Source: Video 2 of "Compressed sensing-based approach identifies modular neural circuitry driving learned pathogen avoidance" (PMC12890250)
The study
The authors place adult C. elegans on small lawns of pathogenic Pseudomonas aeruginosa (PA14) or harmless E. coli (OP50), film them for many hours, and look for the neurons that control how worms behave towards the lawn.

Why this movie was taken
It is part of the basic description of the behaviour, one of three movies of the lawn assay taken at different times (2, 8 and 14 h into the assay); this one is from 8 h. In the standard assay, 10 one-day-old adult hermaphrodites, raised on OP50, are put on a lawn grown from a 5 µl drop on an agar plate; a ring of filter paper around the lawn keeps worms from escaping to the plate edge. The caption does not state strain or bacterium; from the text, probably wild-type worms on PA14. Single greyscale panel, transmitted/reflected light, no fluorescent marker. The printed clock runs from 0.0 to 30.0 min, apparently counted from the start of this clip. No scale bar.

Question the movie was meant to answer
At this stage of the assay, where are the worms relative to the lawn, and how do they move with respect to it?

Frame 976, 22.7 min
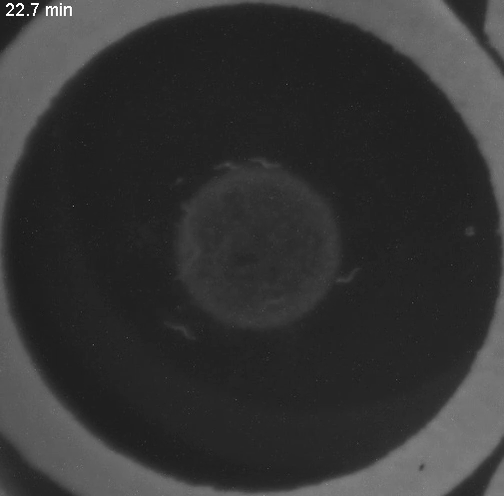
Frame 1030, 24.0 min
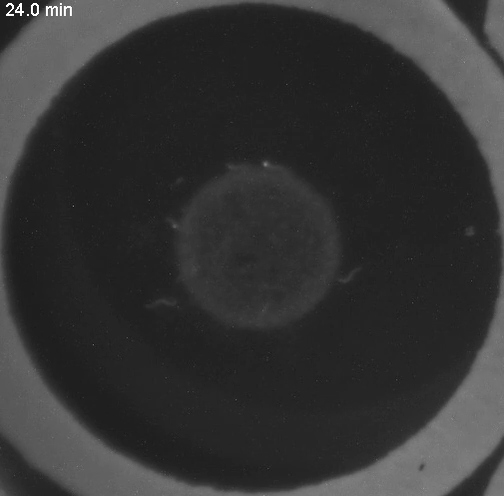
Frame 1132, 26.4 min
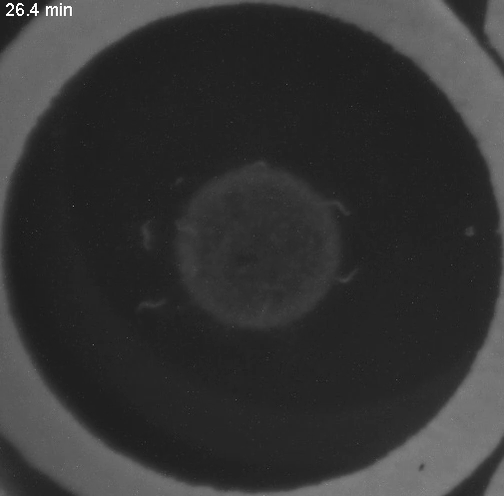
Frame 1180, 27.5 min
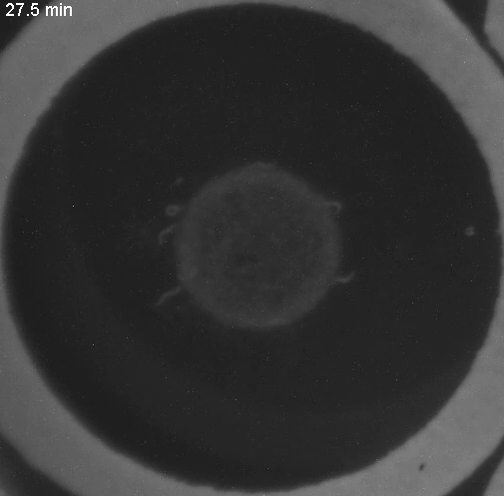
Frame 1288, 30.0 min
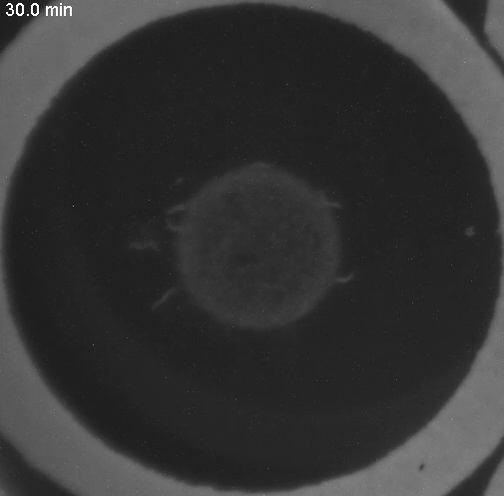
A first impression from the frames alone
Worms converge on a straddling state, one end at the lawn and most of the body on bare agar. By 28.2-30.0 min several worms lie roughly radially around the lawn, with one end at the bacteria and the body outside, as if docked. At 0.0 min worms were mainly either in or out. This suggests a third, semi-stable state between feeding and avoidance that in/out scoring would miss. Known biology: worms sense lawn oxygen, odour and food at the edge. Inference: if heads point in, worms could feed while the body stays in higher oxygen or away from bacterial products; if tails point in, these are stalled exits. Head direction is unresolved, so the posture is seen but its meaning is not.

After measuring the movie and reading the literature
Worms stall half-in at the bacterial edge
Eight hours into the assay, worms hold one end at the edge of the bacterial lawn for minutes with much of the body outside; most of those seen at the end had come from outside, matching the stalled re-entry that the source paper already names and measures.

Two tests that the reader's idea needs cannot be run here: telling heads from tails (tried, no consistent difference) and comparing with worms on harmless bacteria (no such movie). There is also no readout of feeding or oxygen.

The posture is real. At 30 min, 5 of the 7 worms visible at or outside the margin hold one end at the lawn with the rest on bare agar. The lawn outline is stable and nothing is spliced. Contact with the margin ends at its highest, 3.68 blobs per frame, but does not climb steadily and begins at 1.67, mostly from worms lying along the edge; an automatic count of radial bodies shows no clear late rise, though it is unreliable. The first docking starts at 8.8 min, far earlier than the reader says, and lasts 10.5 min; the same worm then backs off and docks again.

Where did the straddlers come from? Four of the five seen at the end came from outside. Of 11 straddling bouts traced by eye, 6 began outside, 4 began inside and 1 is two merged worms. All 6 inward bouts lasted at least 2 min, four of them still running; only 1 of the 4 outward ones did. So stalled re-entry explains most of the end state, in this one movie, while slow exits are a true minority.

The other movies show the same posture. At 2 h one worm docks, withdraws and finally enters, in about 1.6 min of contact. At 14 h nearly all worms are off the lawn and no contact exceeds 3.1 min. That is shorter than at 8 h, although the paper's latency is longest late; latency includes time spent off the lawn after first contact, so it is a different quantity.

The source paper reports the behaviour in words, plots it as latency and pictures it in Figures 1C, 1E and 5G. Its occupancy score counts any contact as being on the lawn, so occupancy hides straddlers, but latency captures the inward ones. Three further figures opened late show no lawn posture. Head pokes on harmless lawns resolve within 5 s.

What is left is small: straddling on the way out, which the paper does not score in the passages read. It rests on four bouts, three of them brief, with identity uncertain inside the dim lawn. A head marker and a record of the direction of arrival and departure at each contact would settle it. The cause of the arrest is untested here. Overall this is the paper's own finding seen again.

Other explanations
1. Stalled or slow exits: seen in 4 of 11 traced bouts, so a real minority; under 10% that they are the majority at the end (1 of 5). Approximate frames 415-478 (1.4 min), 955-1123 (3.9 min), 1192-1219 (0.6 min), 1252-1288 (0.8 min, cut off). Only 1 of 4 lasts >=2 min, so most are brief. Identity inside the dim lawn is uncertain. 
2. A separate feeding state with the body in higher oxygen: about 7%. Untested; the 2 h worm shows the same posture. 
3. Sick or immobile worms as main cause: about 5%. Docked worms retreat and return. 
4. Artefact: under 2%. 
5. Return to a favoured site: lower-right worm only, 1 case; could be following its own path. Untested.

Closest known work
Nearest: PMC12890250 (source, opened): same behaviour, named and measured. Left over: it does not separate docked from hovering worms, or score worms that straddle on the way out. 
PMC11507717 (its preprint, opened at passages): same statements. 
PMC10752585 (opened at passages): head pokes out across the edge of harmless lawns, resolved within 5 s by reversal, pause or forward movement; the nearest match to the outward bouts, but far shorter and without pathogen. 
PMC9548130 (opened at passages): pathogen-trained worms reverse from drops of the bacteria; no minutes-long docking in the passages read. 
PMC12422737 (opened at passages): accept-or-reject decisions on meeting patches of harmless bacteria. 
PMC10077061 (abstract only): hypoxia drives food leaving; no straddling in the abstract.

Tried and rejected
Head-tail assignment from sideways motion: no consistent difference. Automatic radial-angle scoring: unreliable for half-hidden bodies, and gave no late rise. One continuous duration distribution or two: too few bouts, several cut off or merged, so the reader's own refutation test is not met either way. First version's '85% for most straddling worms' and 'at least one outward bout': narrowed after tracing bouts. OP50: no movie.

